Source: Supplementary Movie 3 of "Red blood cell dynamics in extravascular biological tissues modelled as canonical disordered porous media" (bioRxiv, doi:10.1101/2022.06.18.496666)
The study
The authors use cell-resolved computer simulations, with microfluidic experiments for validation, to examine how the structure of a porous medium (porosity, disorder) relates to the flow of red blood cells, with tissues such as the placental intervillous space in mind.

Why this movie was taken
It is the experimental counterpart of a simulation in the same geometry. There are no living cells: dyed silicone oil droplets (240 µm diameter, dark in the frames) in water/glycerol stand in for red blood cells, at a droplet flow fraction of 0.2. They flow horizontally through a PDMS device with cylindrical obstacles (apparently the white circles), shifted randomly from a square grid (disorder 0.5, porosity 0.57). The camera is monochrome; coloured lines are droplet trajectories from TrackMate, brighter colours meaning higher velocity. The small dots on droplets are probably tracking marks. Single panel; no clock or scale bar is visible in the frames supplied, and the frame interval is not stated.

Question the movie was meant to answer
What paths do the droplets take through the array, how fast do they move in different gaps, and how is traffic distributed between gaps over time?

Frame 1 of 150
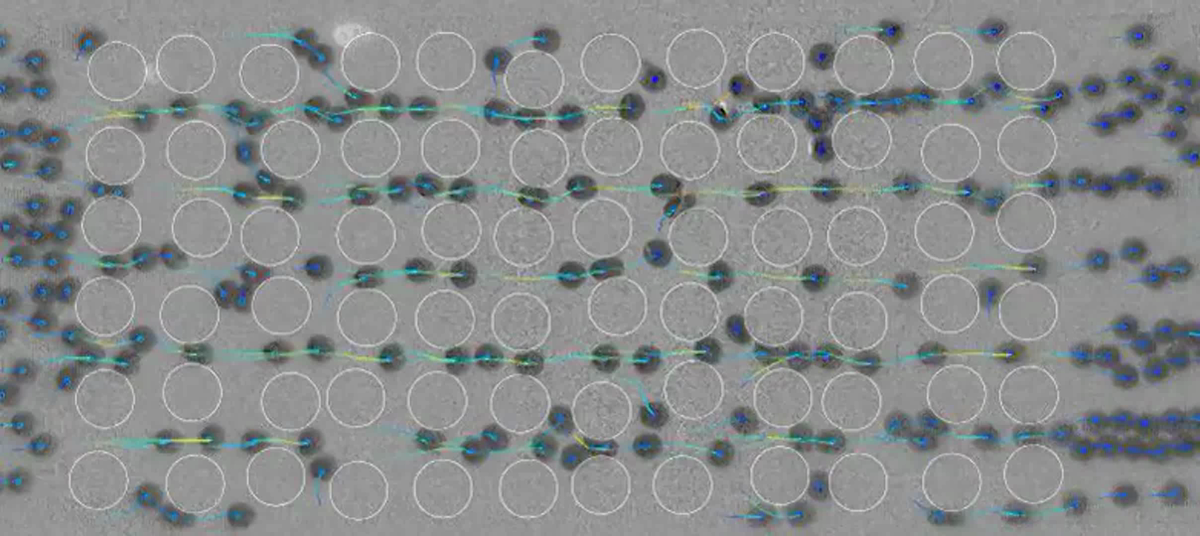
The droplets are already spread through the array, so the frame captures established traffic rather than first filling. They stand in for red cells in tissues such as the placental intervillous space, where maternal blood percolates around fetal villi, here represented by the cylinders. The droplets mimic crowding and confinement, but not a red cell's biconcave shape or membrane mechanics.

Flow imposed along the array drags the droplets through its gaps, and most trails extend behind droplets toward the left, implying left-to-right travel. The droplets line up mainly in the five lanes between obstacle rows, often in single file, since many gaps are only about one droplet wide. They move fastest where lanes pinch between cylinders and slowly in the open inlet and outlet regions, as expected when similar flow must pass through less open area.

Fewer droplets occupy the cross-gaps linking lanes, where little net pressure difference probably drives them. Some are slow there, including a stack between two cylinders toward the outlet and a cluster near the inlet; one frame cannot show whether they are stuck or changing lanes. Random obstacle shifts make the gaps unequal, so the test is whether disorder, and droplets that alter a gap's resistance, redistribute traffic over time.

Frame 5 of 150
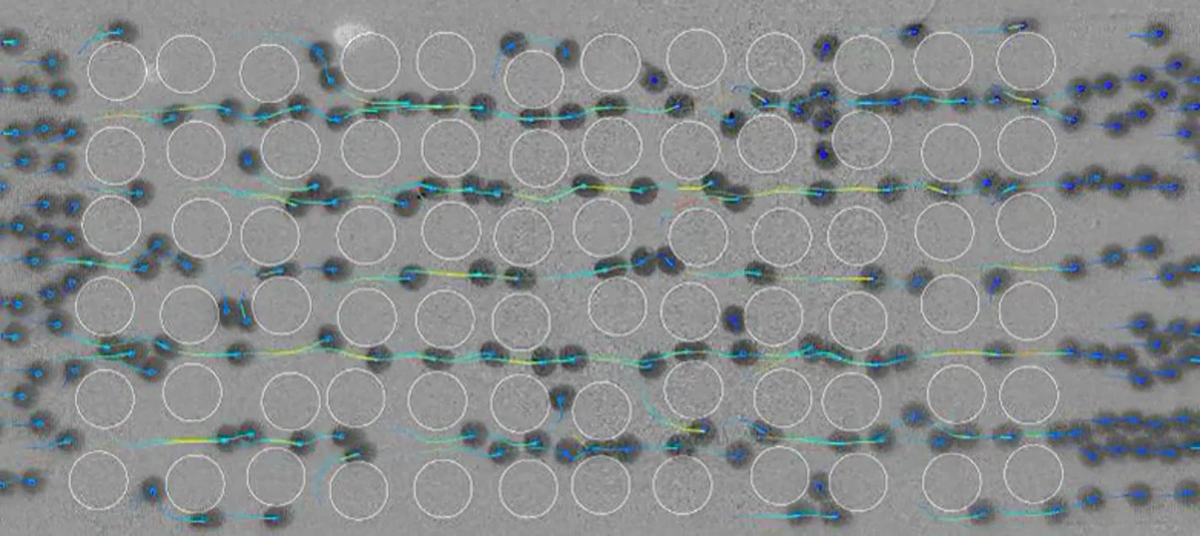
Lane droplets advance by about one droplet diameter or more to the right, confirming the flow direction, while several cross-gap droplets barely move. This fits pressure falling mainly along the array, with only small, unequal differences across it.

The cross-gaps nevertheless exchange traffic. Around one cylinder in the fifth obstacle row down, a droplet finishes descending from lane four into lane five, while in the next cross-gap upstream another climbs the opposite way. Random obstacle shifts probably create these local reversals. Higher up, a droplet squeezes from a cross-gap into lane two just ahead of an arriving one; its very fast trail may partly be a tracking error while they touch.

Beside lane three, a slow droplet lingers on the upstream side of a cylinder, probably near a stagnation point, and lane droplets close up behind it. The inlet cluster splits, one droplet entering lane three while two sink into the cross-gap. The lowest droplet in the outlet-side stack hardly moves, so it is slow but not yet proven trapped.

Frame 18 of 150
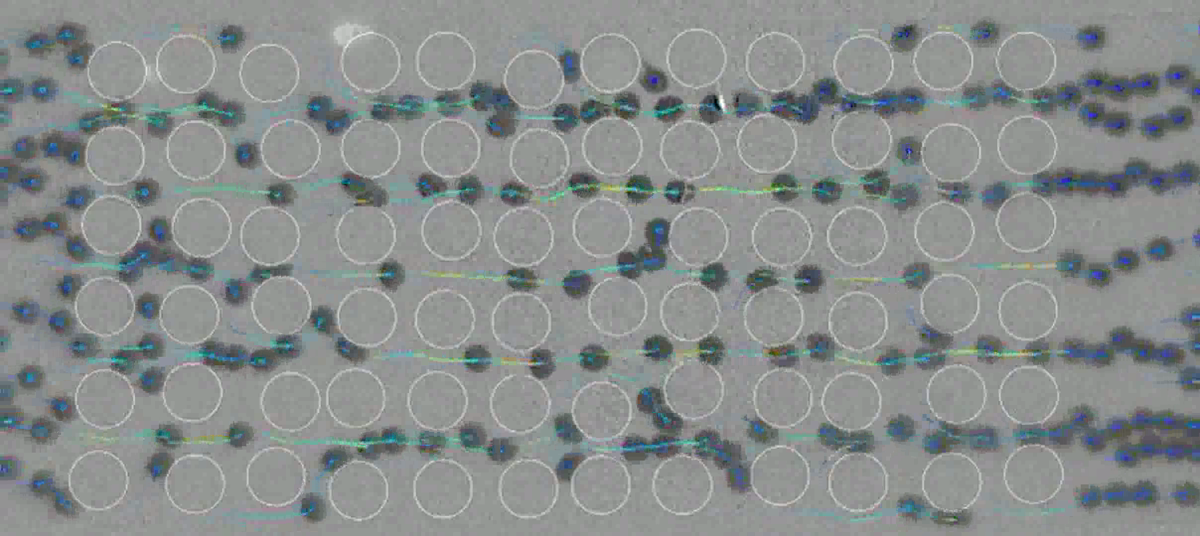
The cross-gaps act as slow side routes between lanes rather than dead ends. The lowest droplet in the outlet-side stack descends into lane two, so it was not trapped, while a droplet in the next gap downstream climbs from lane two toward lane one. Another climbs slowly out of the gap between lanes four and three and merges with lane three, where the faster flow carries it on.

Beside lane three, one lingering droplet slips past the cylinder, but a follower turns upward into the cross-gap. Near the stagnation point, neighbours and small shifts in resistance probably decide which branch each takes.

The droplet climbing from lane five never properly joins lane four: it rounds the cylinder and, behind a lane-four droplet, turns back down the next gap. Only one droplet, in the cross-gap above lane one, stays fixed throughout, so it is effectively stalled there, by local stagnation or contact with a cylinder.

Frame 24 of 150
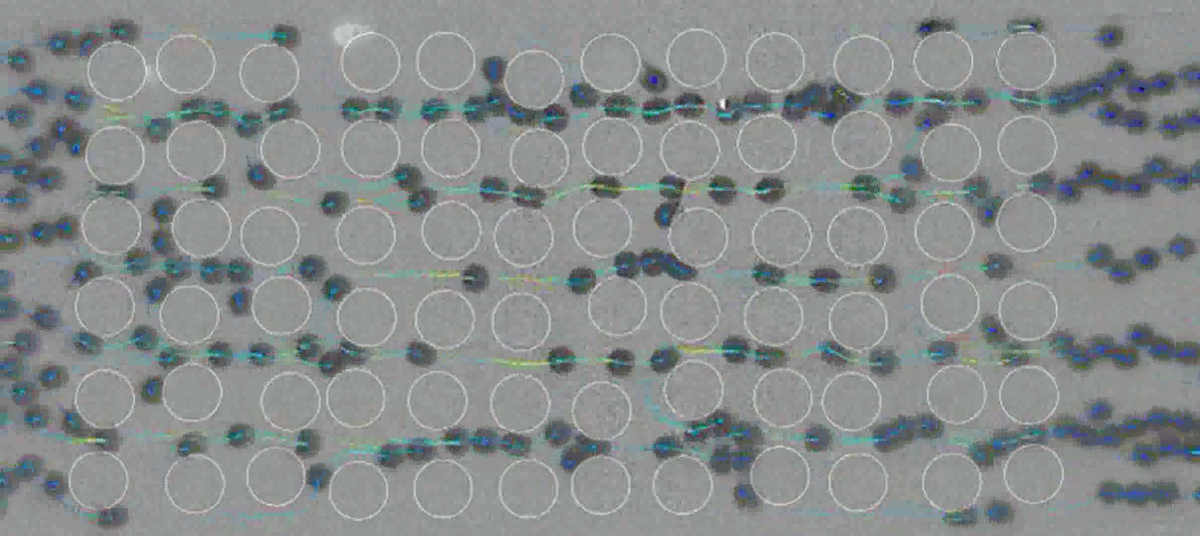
The stagnation zone beside lane three now acts as a splitter. The follower that turned upward climbs to the edge of lane two, while the droplets behind it flatten into file and slide beneath the same cylinder, staying in lane three. Successive droplets thus leave almost the same spot by different routes, strengthening the earlier idea that small differences in position, or neighbours' effects on local flow, tip the choice.

Some side routes are reused. Near the outlet, a second droplet climbs from lane two behind the first, so fixed geometry probably biases that gap upward. In the top obstacle row, one droplet rises from lane one on a cylinder's upstream side while another sinks back on its downstream side: a slow detour around the obstacle.

Two droplets descending from lane four slide around the underside of a cylinder and press against an already crowded lane five, where neighbours leak toward the device's lower edge. The stalled droplet above lane one remains fixed.

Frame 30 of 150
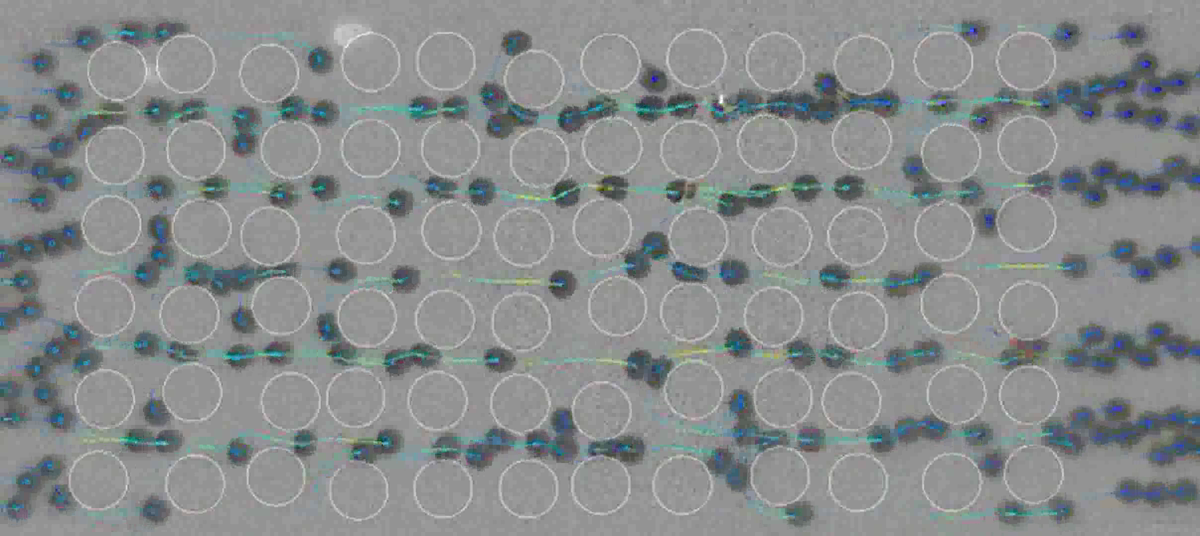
The junctions keep diverting some droplets while passing others, so side traffic is intermittent but follows repeated routes. At the stagnation point beside lane three, the earlier diverted droplet merges into lane two and another turns up the same cross-gap, while neighbours slip under the cylinder and speed away. Each departure probably frees the space for the next choice.

Near the inlet, one droplet completes a descent from lane one into lane two and another follows. In lane one, where a low-set cylinder narrows the passage, arriving droplets fan out: one starts up the detour taken by its predecessor, another veers down and a third continues. At crowded lane five, the leading droplet of the pair that came down from lane four never joins the file: it rounds the cylinder and turns up the next gap, back toward lane four. Below it, a lane-five droplet rounds another cylinder to the lower edge.

Geometry alone does not guarantee passage: near the outlet, the first climber joins lane one, but the second has not moved, weakening the earlier inference that this gap is steadily biased upward.

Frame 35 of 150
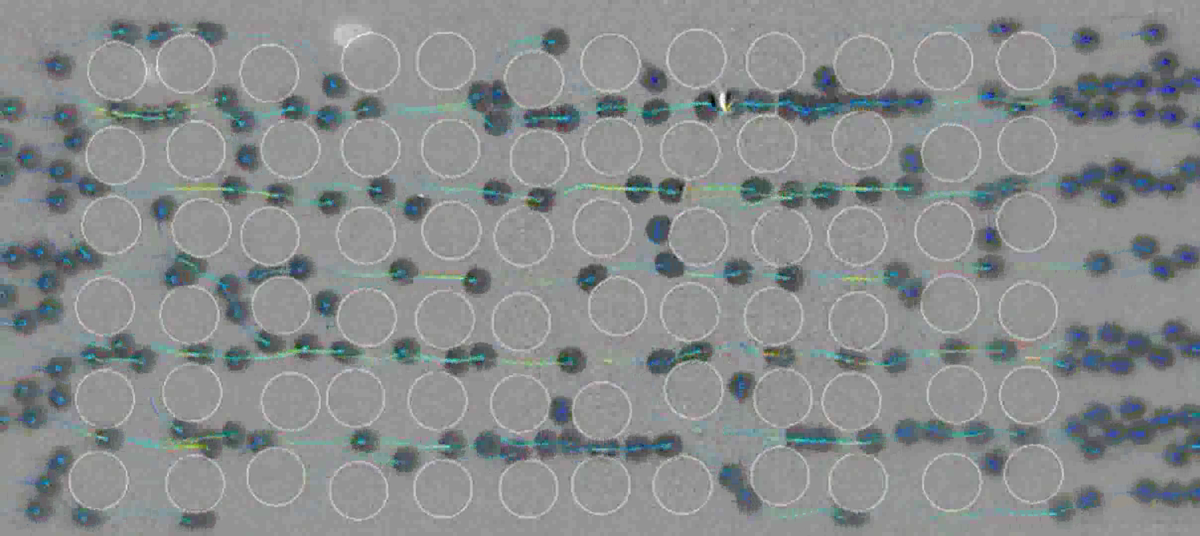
Neighbouring cross-gaps near the inlet carry opposite traffic. One droplet climbs from lane three to the edge of lane two, while the one beneath it, which had leaned into the same gap, drops back and is carried on along lane three. One gap further on a droplet descends from lane three into lane four with others turning after it. In the next gap downstream another creeps upward, so the two gaps either side of one cylinder run in opposite directions, probably because shifted obstacles set different local pressures.

At the stagnation point beside lane three, the diverted droplet climbs slowly and a second settles beneath it, pressed against the cylinder, while those ahead escape along the lane. Waiting droplets may partly block both branches.

Crowding also matters: the packed files in lanes one and five advance about two-thirds as far as droplets in lanes three and four, though local gap width could contribute. The stalled droplet above lane one stays put; the second climber near the outlet inches upward, so it is slow rather than stopped.

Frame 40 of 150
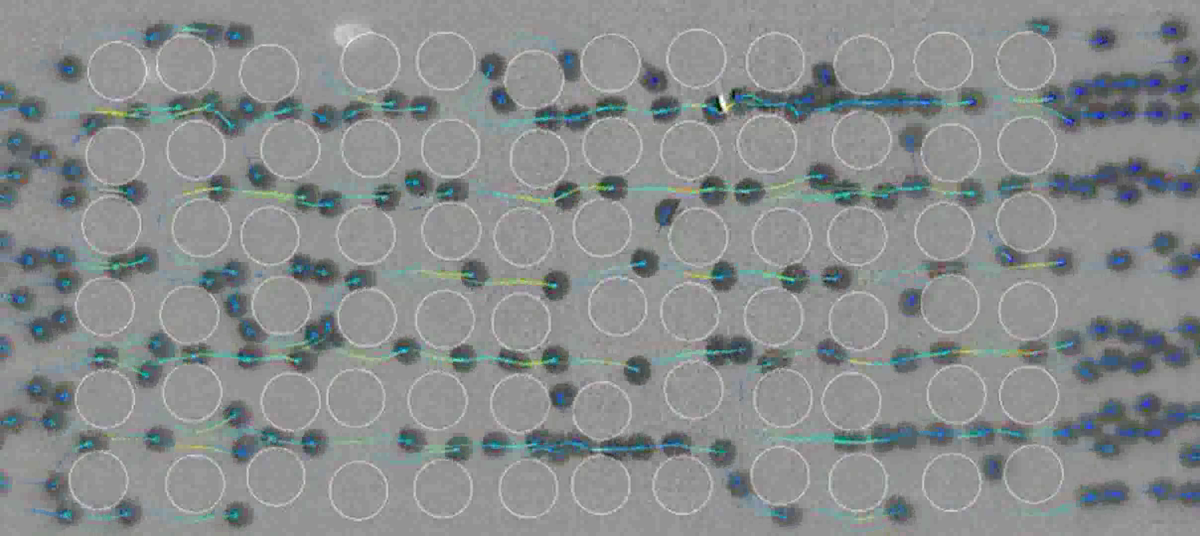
The stagnation point beside lane three clears its backlog. The droplet pressed beneath the diverted one bends around the cylinder, stretches through the narrow passage below and rounds up as it speeds away along lane three, probably as flow squeezes it against interfacial tension. The diverted droplet keeps creeping to the edge of lane two, so neither branch stayed blocked, and the next arrival is already slowing at the junction.

Near the inlet, the opposed gaps form a detour around one cylinder: droplets sink from lane three on its upstream side, while on its downstream side one rejoins lane three and another climbs from lane four. Such loops may partly cancel net exchange. In lane one, one droplet starts up around the low-set cylinder while its follower stays pressed against the upstream face, as their predecessor sinks beyond it.

Elsewhere, one droplet climbs from lane five into lane four, and the slow climber near the outlet advances. Toward the outlet, another droplet above lane one creeps up by only a small fraction of its diameter, so very slow transit is not confined to the one fixed droplet.

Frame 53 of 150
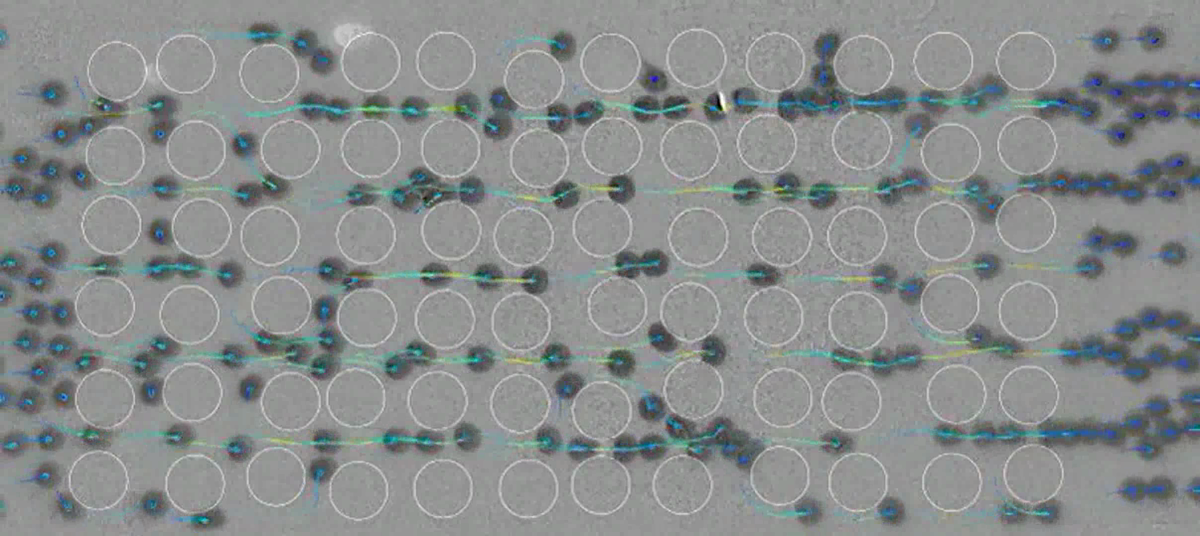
Low-set cylinders let droplets leave a lane and rejoin it downstream, so a side trip need not transfer traffic. In the fifth obstacle row, the climber from lane five reaches lane four's edge, rounds the cylinder and descends again behind a droplet shed by lane four. That droplet wedges back into the packed lane-five file, where others turn toward the lower edge, while a new climber repeats the approach. Repeated use suggests geometry sets the route, though the crowded lane below probably slows its return.

Near the outlet, the slow climber joins lane one and another soon follows faster, restoring support for an upward bias in that gap. Between lanes three and four there, droplets instead descend, so exchange direction is local.

Beside lane three, the diverted droplet enters lane two, the next stays below, and another pair queues.

The slow droplet creeping above lane one has climbed toward the upper edge with a follower behind it. Only the original stalled droplet remains fixed.

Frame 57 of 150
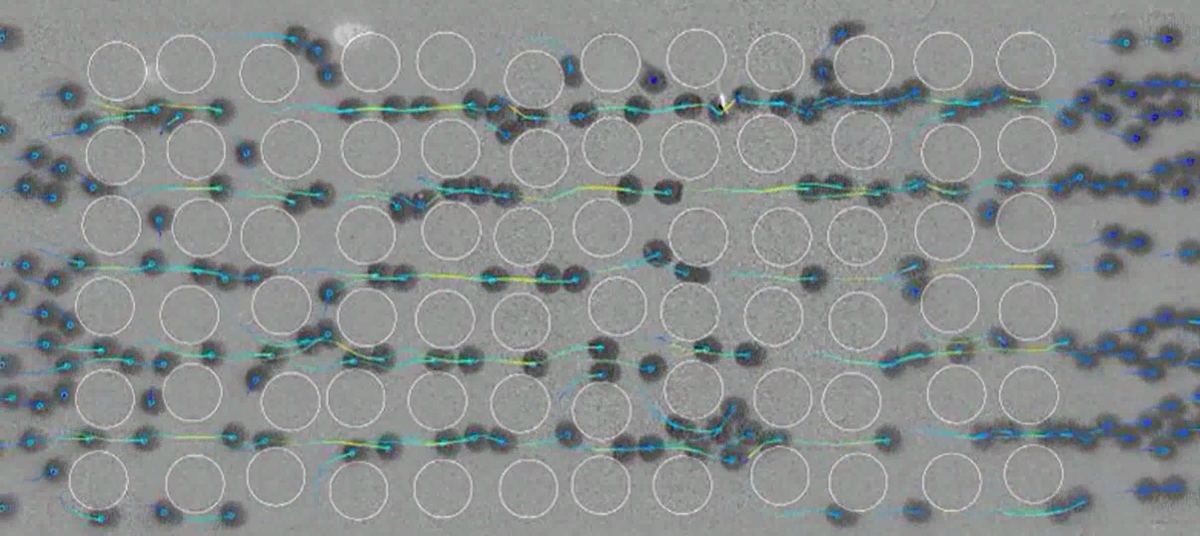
The crowded junction in lane five works as a merge: droplets shed by lane four slide around the underside of a cylinder and compete with the lane-five file for the same exit. One droplet breaks away quickly along lane five while the rest bunch behind it, and another edges up into the cross-gap just downstream. Crowding probably raises resistance at the exit enough to favour this side route, though fixed geometry could do the same.

Above it, lane four clears its own stagnation point. The lingering droplet flattens into the pinch beneath the cylinder and speeds away. The new climber from lane five crests its cylinder alongside a lane-four droplet, and the droplet ahead slows where earlier ones turned down.

Beside lane three, the queued pair separates: the leader elongates under the cylinder as the follower stalls at its upstream side, its branch still undecided. The original stalled droplet above lane one has not moved.

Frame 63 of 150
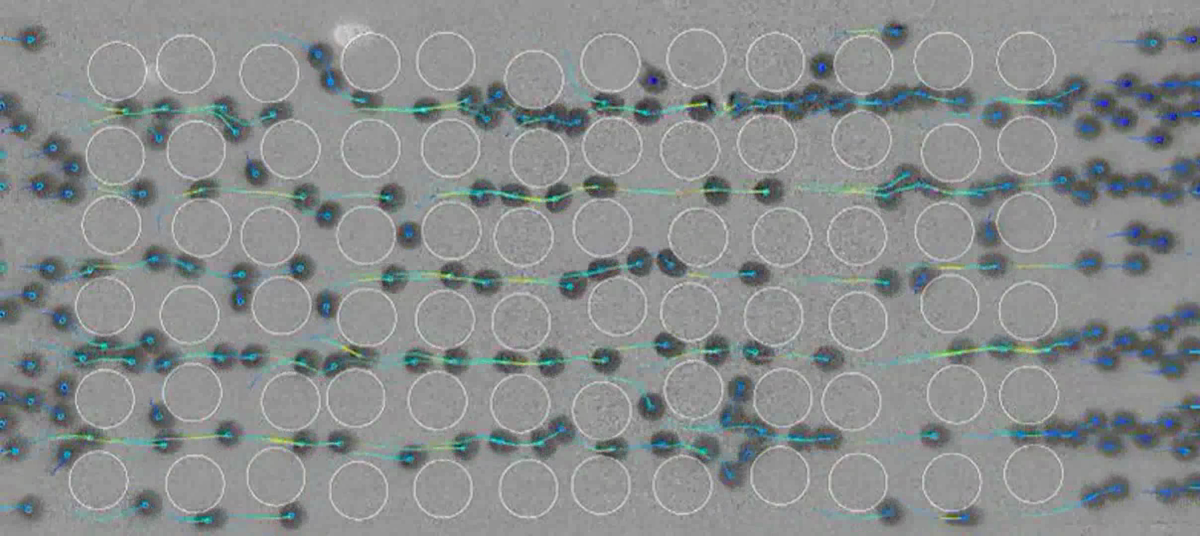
The lane-four junction sorts neighbouring droplets onto different branches. The climber from lane five crests its cylinder and turns down the next gap, repeating the local detour. The droplet that had slowed ahead of it stretches over the next cylinder and stays in lane four, so slowing there does not predict descent. Probably each droplet's side of the dividing streamline decides its branch, with contact between them nudging the choice.

The jam in lane five disperses three ways: some droplets leave along the lane, one climbs the cross-gap and another sinks toward the lower edge. This relieves crowding, but does not separate its effect from geometry.

Near the inlet, the opposed gaps between lanes three and four still run as before: one climber rejoins lane three and another follows, while a droplet descends upstream.

Beside lane three, the undecided droplet flattens against the cylinder and starts to slide beneath it as three close up behind. The stalled droplet above lane one remains fixed.

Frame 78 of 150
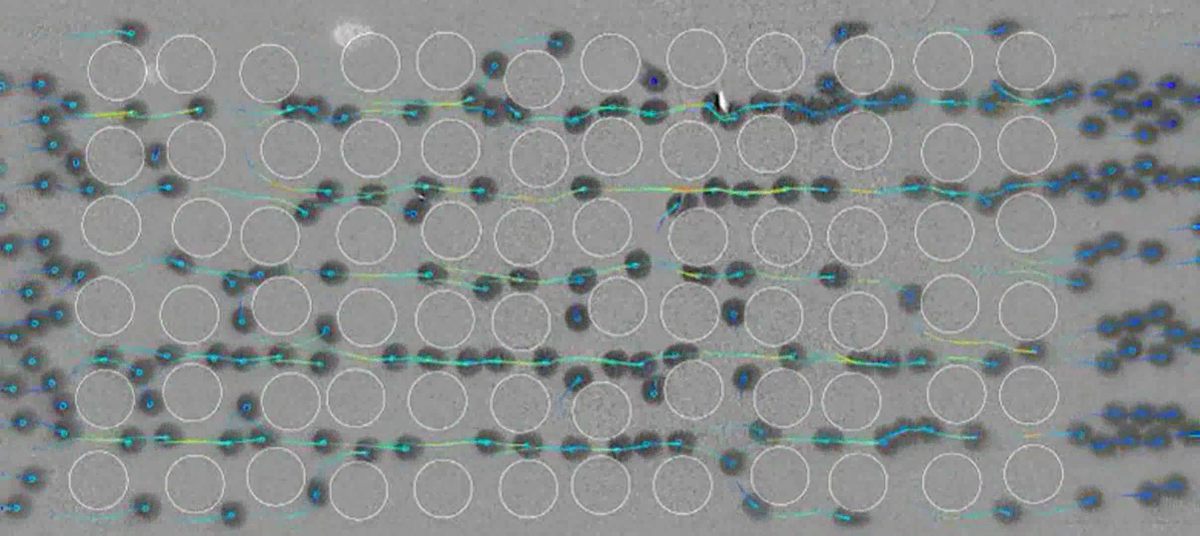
The opposed gaps near the inlet turn out to form a loop rather than an exchange. A droplet that turned down from lane three slides beneath the cylinder along the edge of lane four and is now creeping back up the gap on its downstream side, while another turns down behind it. One row lower, a lane-four droplet starts down one gap as a climber from lane five enters lane four through the next and is swept away along it. The climber behind it had itself come down from lane four's edge and rounded the same cylinder. No droplet is seen climbing two rows in succession, so side trips stay local, probably set by pressure differences between shifted cylinders.

Beside lane three, the undecided droplet slips under the cylinder, the next climbs and wedges into lane two, and later arrivals slide beneath, so one site keeps feeding both branches. Nearer the inlet, a droplet sinks from lane two into lane three and another enters the same gap. Repeated use favours geometry as the bias, with timing left to neighbours. The stalled droplet above lane one has not moved.

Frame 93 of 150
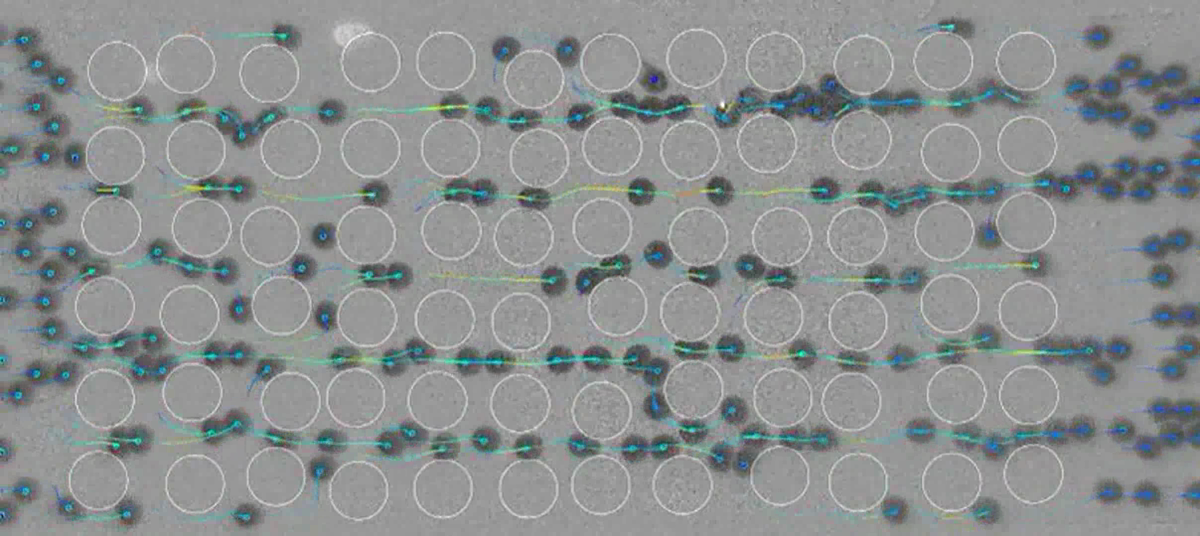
The junction where lane four sheds into lane five sorts droplets by the side of the lane on which they arrive. A droplet descending from lane three enters along lane four's upper side and passes over the next cylinder, while those on the lower side turn down. These include the climber from lane five, which rounds its cylinder and descends again, so its transfer is undone. The descents become a touching train of several droplets, with contact probably slowing it; the sorting itself supports the dividing-streamline explanation.

The train's leader does not join lane five's file. It slides around the underside of the cylinder and turns up the cross-gap just downstream, back toward lane four, so the opposed gaps either side of this cylinder carry the same droplet down and then up.

Beside lane three, two droplets in succession flatten beneath the cylinder and stay in lane; a third lingers, its branch undecided.

Lane one bunches two abreast toward the outlet, suggesting uneven local crowding. Its low-set-cylinder detour returns one droplet while two more round the top. The stalled droplet above lane one remains fixed.

